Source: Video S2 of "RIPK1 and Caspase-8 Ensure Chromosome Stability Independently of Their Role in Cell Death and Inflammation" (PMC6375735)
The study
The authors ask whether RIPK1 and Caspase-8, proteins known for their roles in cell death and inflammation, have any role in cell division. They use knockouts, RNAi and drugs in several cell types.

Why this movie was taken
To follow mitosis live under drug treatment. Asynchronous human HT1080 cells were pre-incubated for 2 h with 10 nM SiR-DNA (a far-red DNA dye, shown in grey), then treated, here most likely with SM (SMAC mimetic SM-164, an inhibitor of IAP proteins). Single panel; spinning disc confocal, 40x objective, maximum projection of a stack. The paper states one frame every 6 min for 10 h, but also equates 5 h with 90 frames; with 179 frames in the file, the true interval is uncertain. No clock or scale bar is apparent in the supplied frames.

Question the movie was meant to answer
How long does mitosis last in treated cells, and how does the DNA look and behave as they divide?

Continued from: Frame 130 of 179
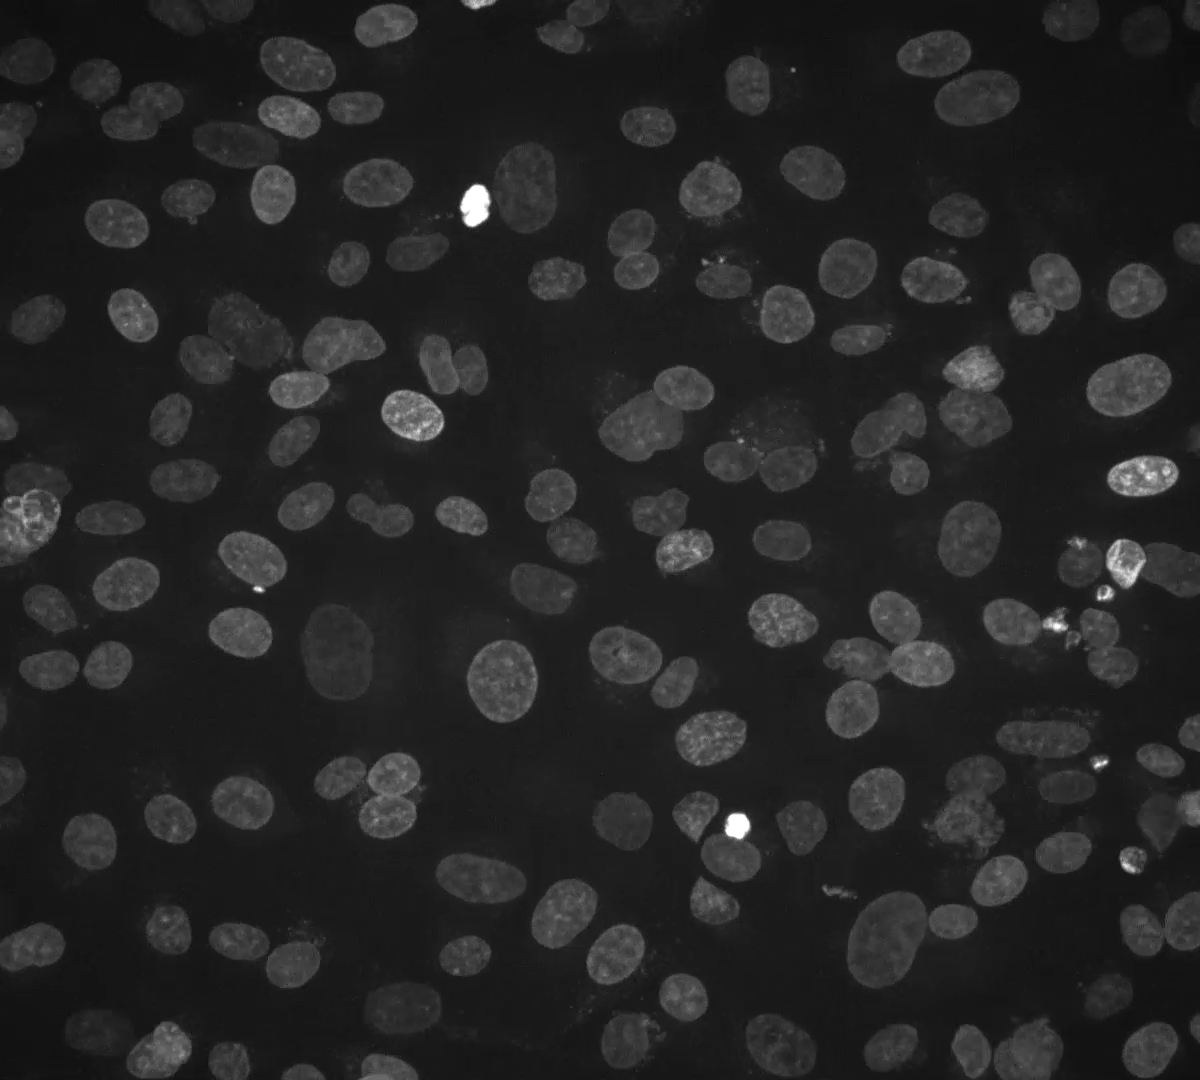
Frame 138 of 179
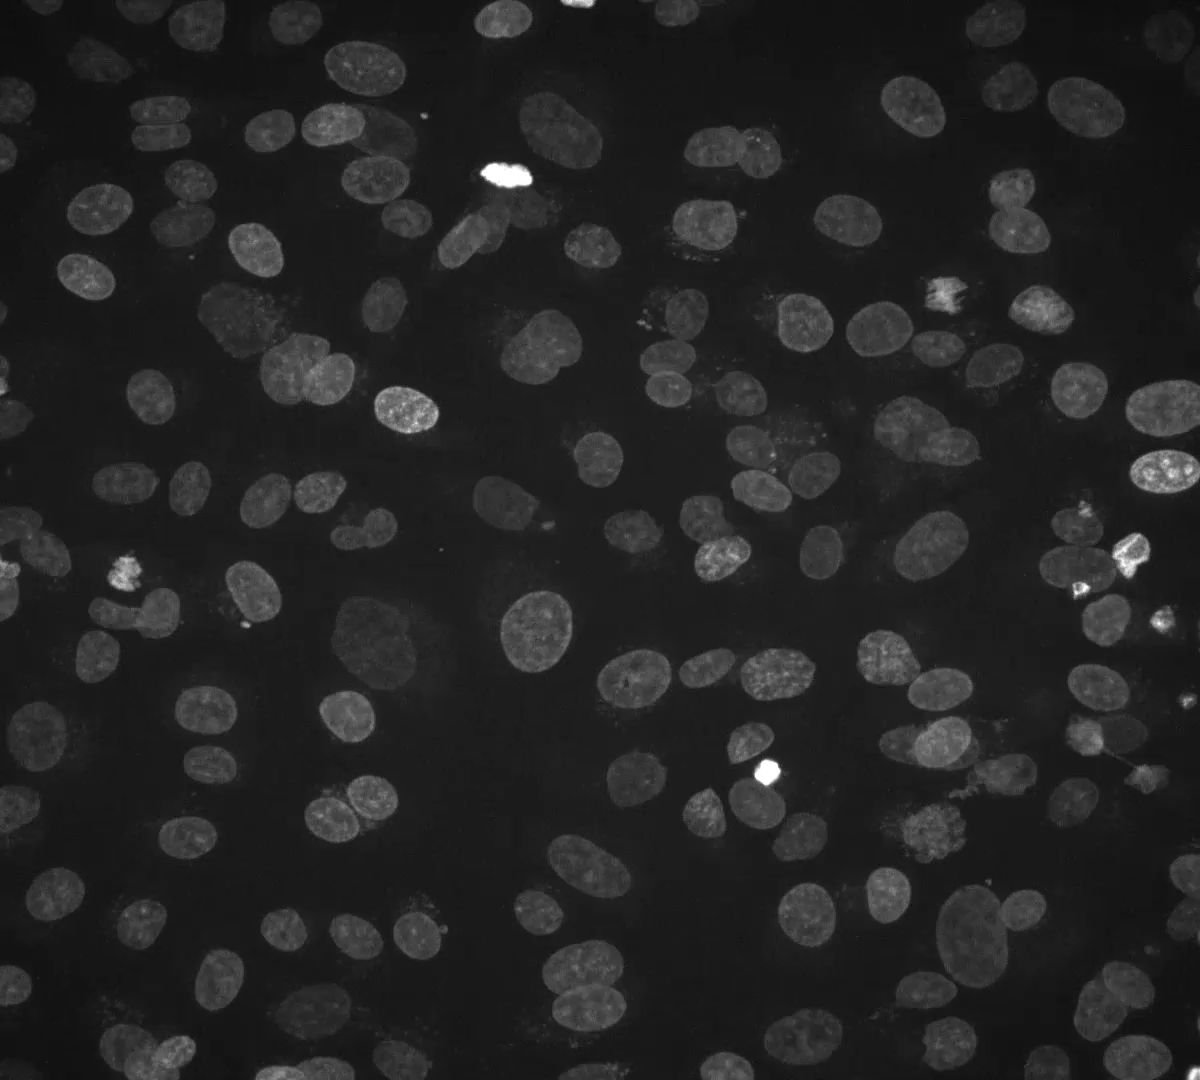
The pair of nuclei at the right edge now shows how lasting its faulty separation is. These are the daughters of the anaphase at frame 126: as they return fully to view at 133-134 they taper toward each other, and a thin DNA-positive thread still joins them now. A chromatin bridge lasting 12 frames (40-72 min) means that the chromatids were not fully resolved or cut after mitotic exit. The tapered nuclei suggest that the bridge is under tension, and one daughter is small and lumpy.

New entries continue. In the upper right, one cell is coarse at 130-132, ragged and condensed by 133, with a few small DNA fragments beside its chromosome mass, and still undivided 5 frames later (about 17-30 min), not yet abnormal. At the left, another shows ragged condensed chromatin by 137.

The slow upper-right cell now has one smooth-edged, coarse oval nucleus, strengthening exit without visible segregation. The cell condensed since 96 holds many small lumps in a rounder cluster, fitting micronucleation better than a single re-formed nucleus, though death is not excluded. The granular lower nuclei stay intact.

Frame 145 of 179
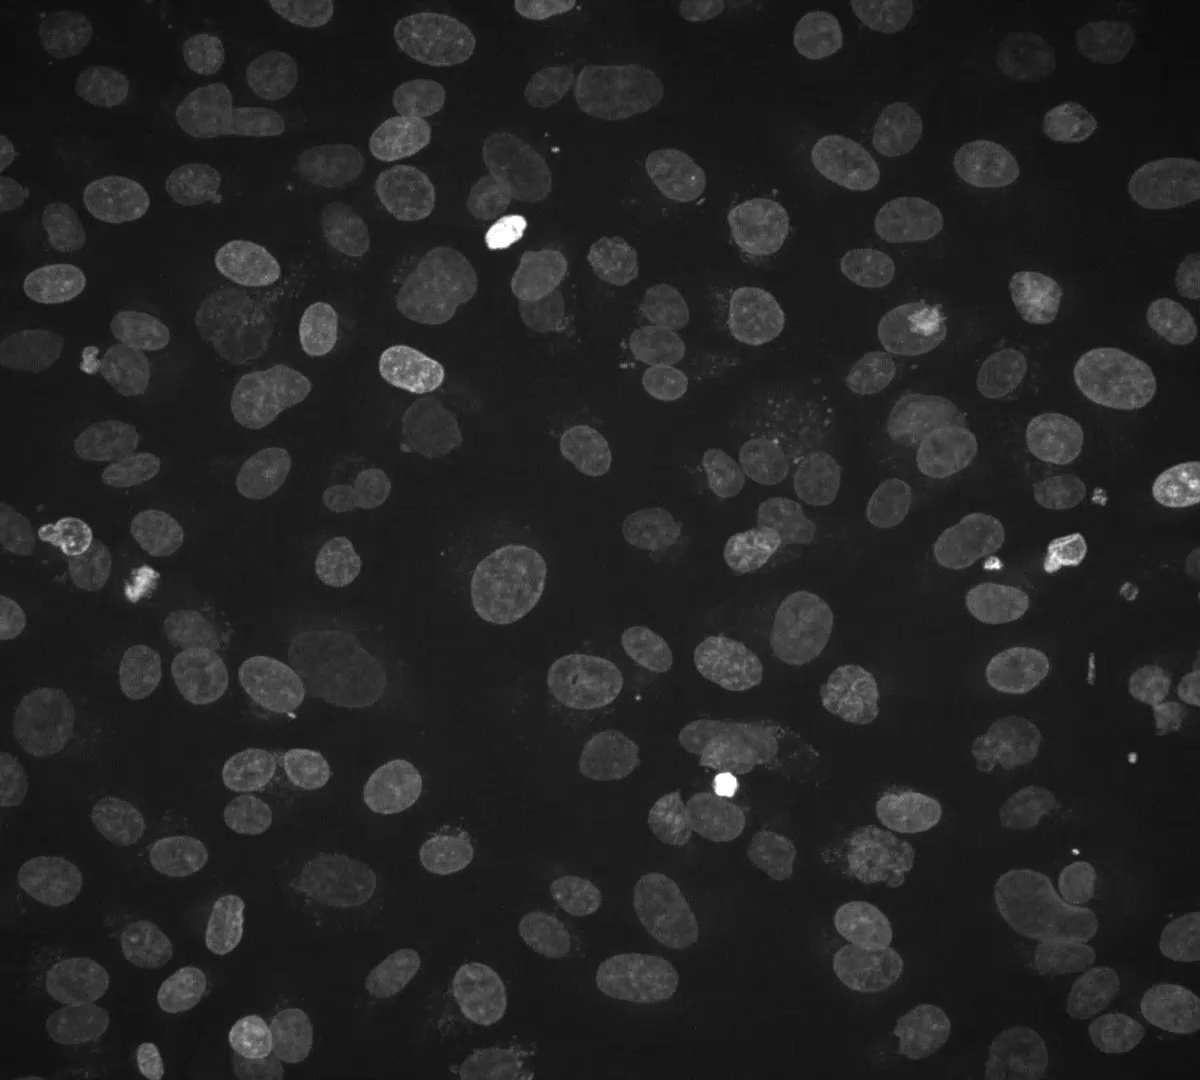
The checkpoint release is now slow in a second wave of mitotic cells. The upper-right cell, condensed since at least frame 133, is still ragged at 143 and remains a single compact clump, now overlapped by a neighbour's nucleus, after at least 12 frames (about 40-72 min). The left-hand cell, condensed since 137, keeps a frayed, plate-like outline without anaphase for 8 frames (27-48 min), not yet abnormal. Unaligned chromosomes probably hold both.

The bridged daughters at the right edge draw together from 139 and touch by 141, with no thread now resolvable. Joint recoil fits daughters still tethered, perhaps sharing cytoplasm after incomplete cytokinesis, though ordinary migration could do the same. Whether the bridge broke or slackened is unclear; one daughter carries a small bud at 142-144, a possible micronucleus.

The small mottled nucleus near the upper-right corner appears to be the one that left mitosis undivided around 102. It dims rather than brightens, so a new prophase is unlikely. The cell condensed since 96 still holds its many lumps, supporting stable micronucleation over prompt death, and the granular lower nuclei remain intact.

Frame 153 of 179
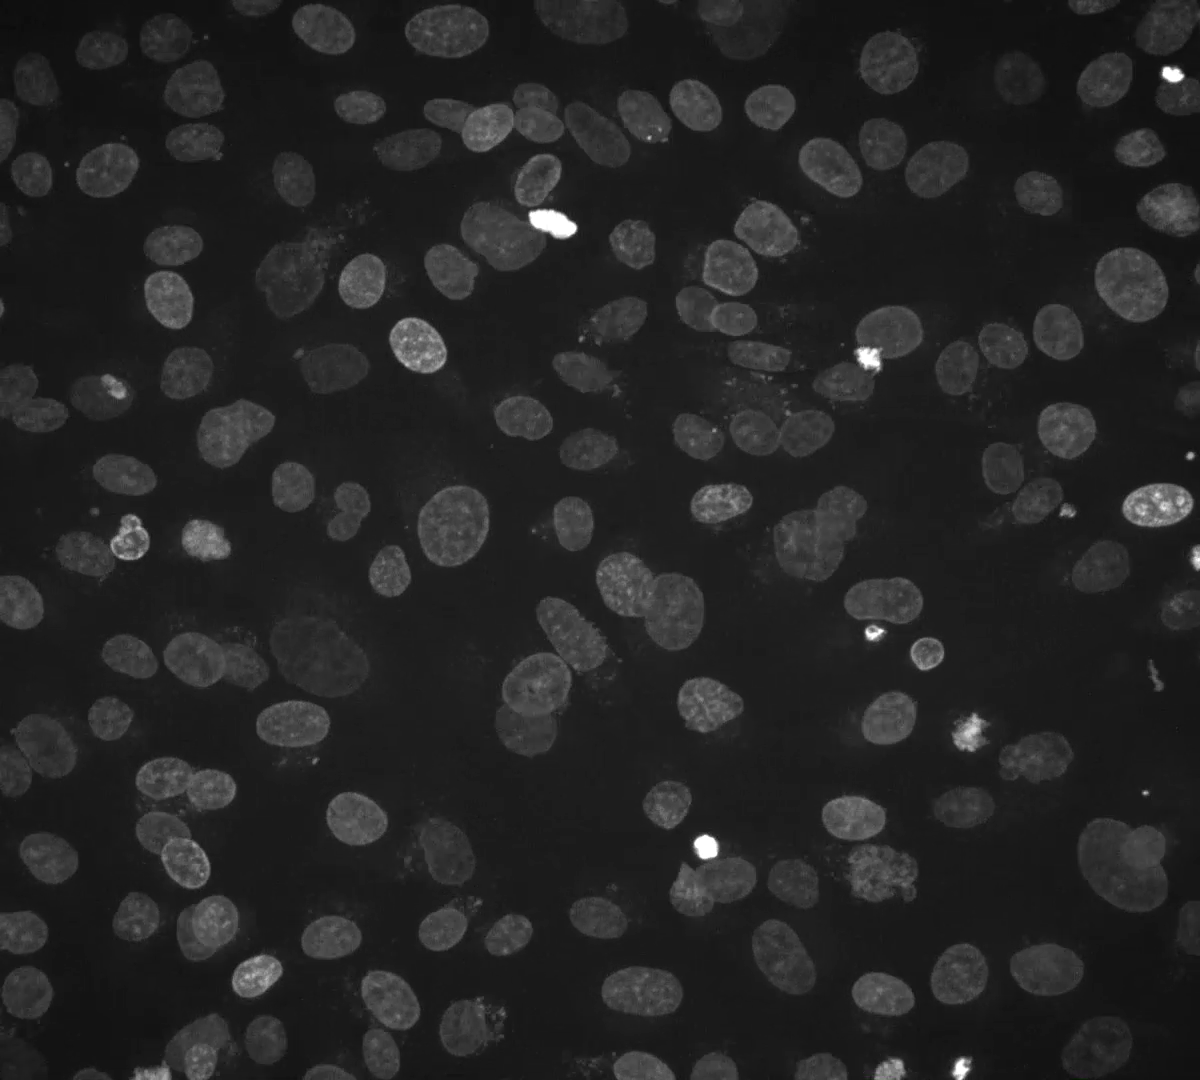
Mitotic entry still works while completion lags. In the right half of the culture, one cell's prophase is well resolved: its nucleus, an ordinary oval at frame 146, is notched with DNA concentrated at its rim by 147-148, pinches into an hourglass at 149 and collapses at 150 into a compact mass, which shows radiating arms by 152. Microtubules and dynein probably deform the envelope before it ruptures. This repeats the frame 95-97 sequence, supporting prophase rather than death as the cause of such rims.

The upper-right cell condensed since 133 tightens into a brighter, spiky clump but remains undivided after at least 20 frames (about 67-120 min), so its checkpoint is probably unsatisfied. The left-hand cell, condensed since 137, collapses from its plate through a wedge at 146-147 into a bar at 148. It is briefly two-lobed at 150, as if segregation began, but from 151-152 it is one broader, dimmer mass without a visible sister. Failed segregation or slippage now fits better than a plate turned face-on.

The mottled upper-right nucleus and the granular lower nuclei remain intact, and the many-lumped nucleus persists.

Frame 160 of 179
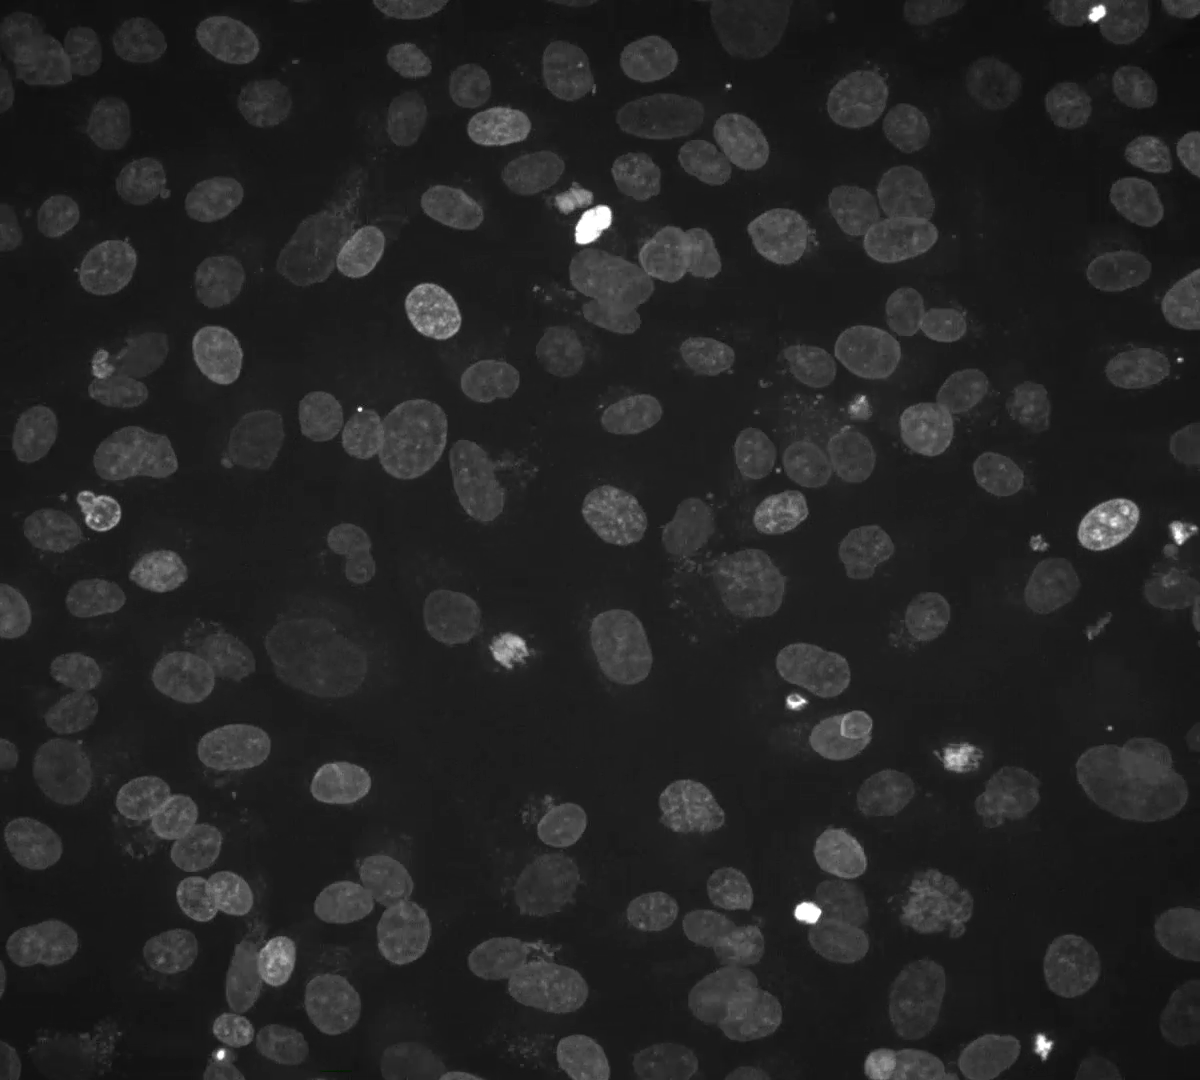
Mitotic entry remains fast, with two cells starting while older mitoses still fail to show daughters. Near the middle, a nucleus with rim-concentrated chromatin at frame 158 collapses at 159 into a compact mass, now ragged with protruding arms; envelope rupture therefore probably takes a frame or so (about 3-6 min). Beside the intense clump in the upper middle, another rim-bright nucleus buckles and pinches at 154-155 and is now a small bilobed mass, probably early prometaphase rather than separated chromatids.

The left-hand cell condensed since 137 has relaxed into one coarse oval nucleus. It carries slightly more SiR-DNA signal than its whole plate did at 144-145, so both chromatid sets probably stayed in one cell. The right-hand cell condensed since 150 keeps long projecting arms after 10 frames (33-60 min), probably with unaligned chromosomes.

The upper-right clump, condensed since 133, slips beneath a neighbouring nucleus at 156-157 and is gone at 158; a smaller, dimmer one nearby from 159 may be unrelated. Death with detachment or movement out of focus now rivals my checkpoint reading. The many-lumped and granular lower nuclei persist.

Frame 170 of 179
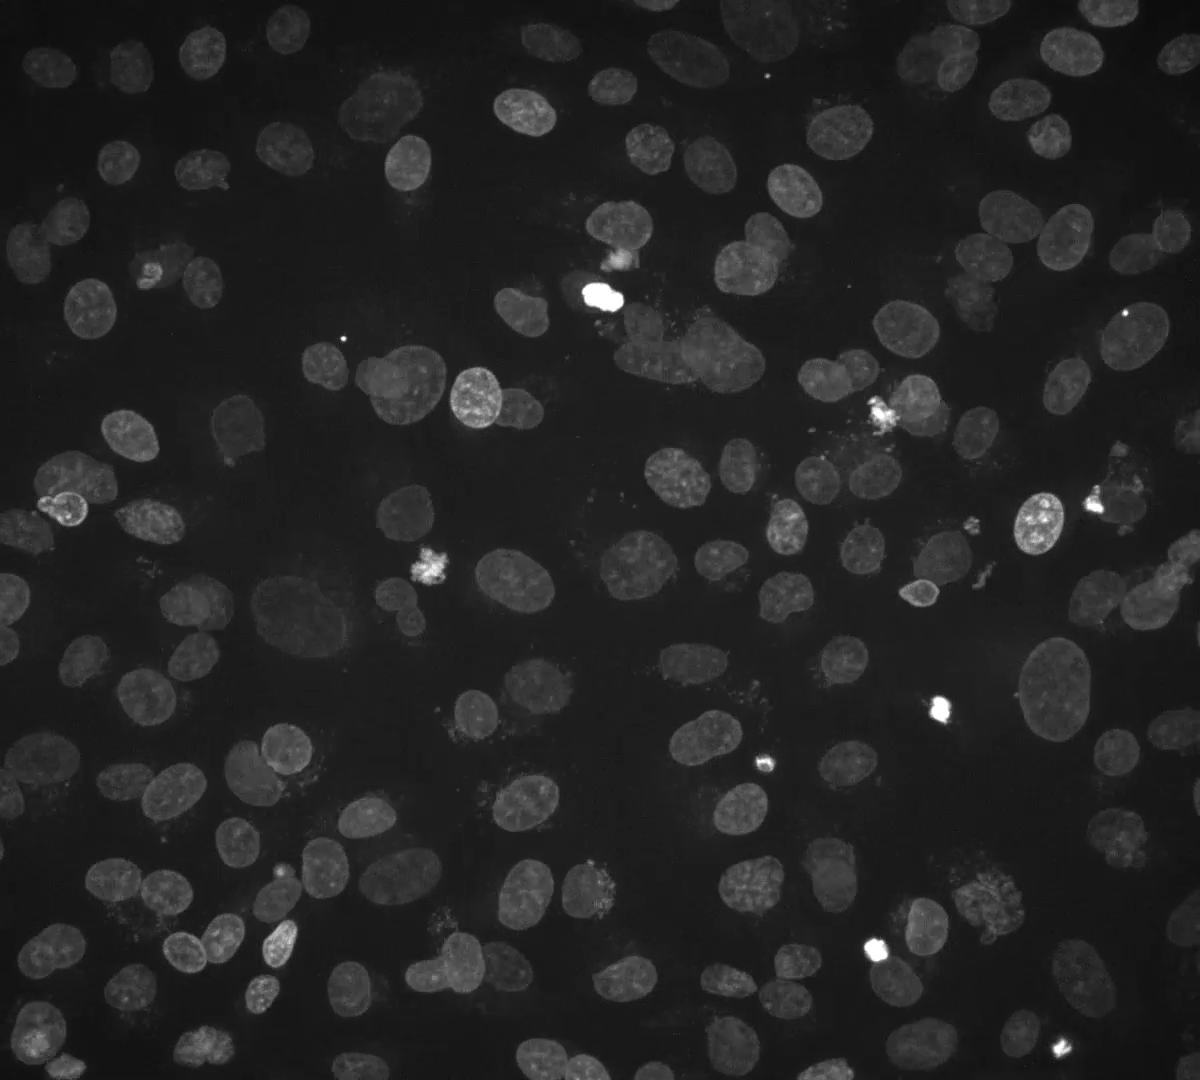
Completion of mitosis still lags: condensed cells pass these 10 frames (33-60 min) without a visible anaphase. The mid-culture cell, ragged at frame 160, still has protruding chromosome arms 11 frames (about 36-66 min) after its nucleus collapsed, probably because unaligned kinetochores keep its checkpoint active. The right-hand cell condensed since 150 loses its projecting arms and tightens abruptly between 163 and 164 into a smaller, much brighter mass that then stays compact. Its summed signal hardly changes, so no chromatid set has left. An edge-on metaphase plate is possible, but persistent compaction 20 frames after condensation also fits death from mitosis.

The mass beside the intense clump is also held. From its bilobed start it becomes a ragged cluster with projecting arms by 163-167 and shows no daughters 15 frames (50-90 min) after its nucleus pinched, consistent with prolonged prometaphase.

The dim upper-right clump brightens from 162 into a spiky mass. That makes its disappearance more likely a rounded, loosely attached cell leaving the focal stack than a death, though a different cell is possible. If it is the same cell, it has been condensed for at least 37 frames (about 2-3.7 h). The many-lumped and granular lower nuclei persist.

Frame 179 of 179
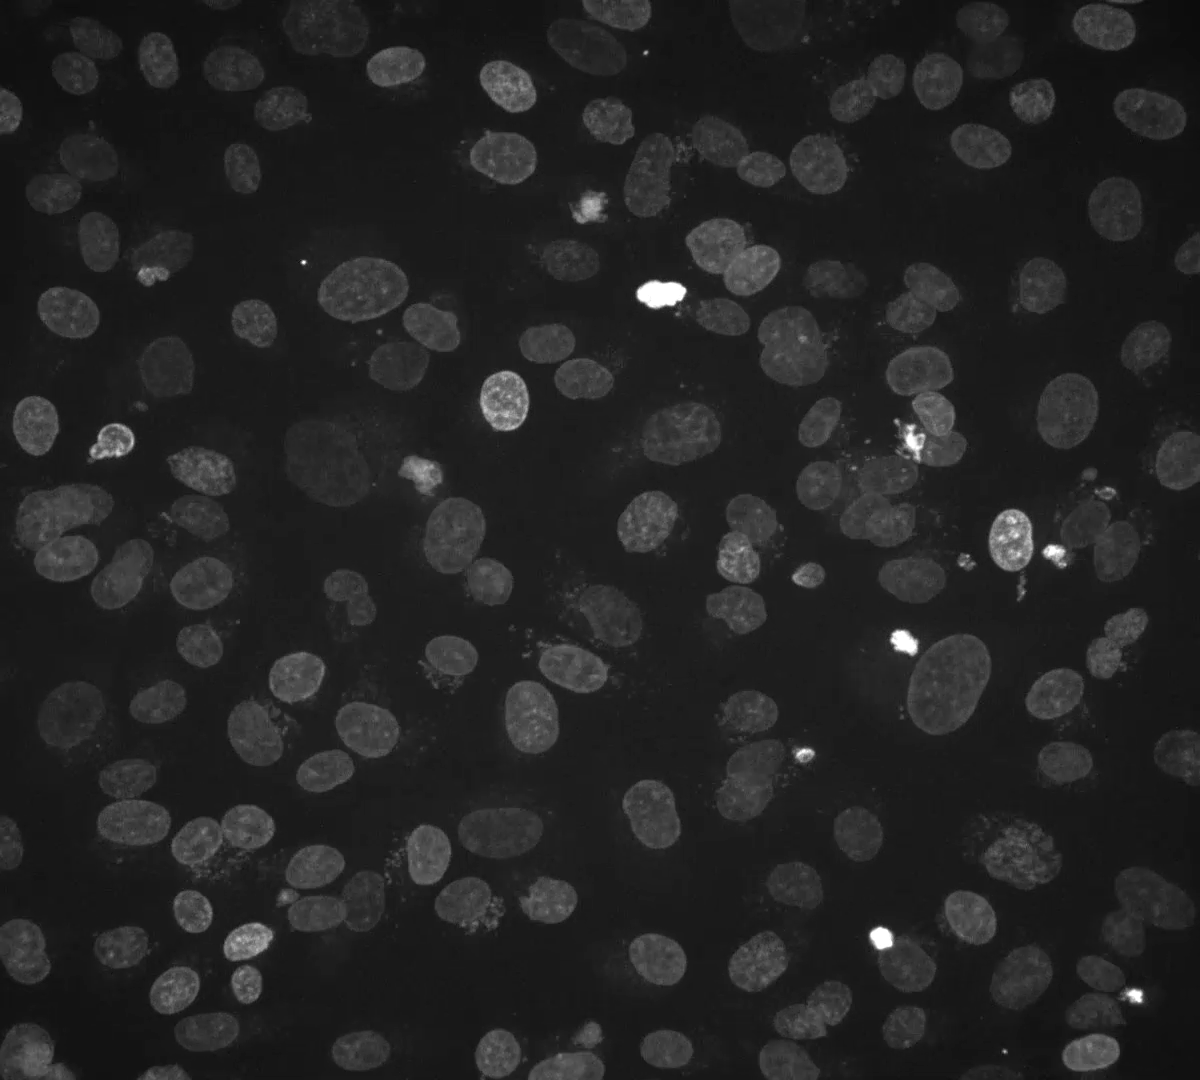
Mitosis ends without a visible division in the mid-culture cell. Its ragged chromatin tightens at frame 171, passes through a wedge at 173 and is now one coarse mass, about 20 frames (66-120 min) after its nucleus collapsed. I find no sister, and the mass keeps about 0.9 of the signal its chromosomes had at 166-167, so slippage or failed segregation is likely, though early death remains possible. The right-hand cell condensed since 150 broadens into a lumpy mass at 175-178, narrows again and is still undivided after 29 frames (about 97-174 min). That weakens my suggestion of death and fits chromosomes still shifting on a spindle. The mass beside the intense clump keeps its projecting arms and is undivided after 24 frames (80-144 min), a second sustained prometaphase.

The spiky upper-right mass frays into loops beside neighbouring nuclei, so dead-cell debris now rivals prolonged arrest. The many-lumped and granular nuclei persist.

Overall, entry stayed brisk while several later cells failed to divide. Drug action is possible, but bridges and probable undivided exits also occur in the companion films that file order makes the DMSO and RIPK1-inhibitor movies. SiR-DNA with light is known to entangle chromosomes (PMC10509460) and is a strong alternative.

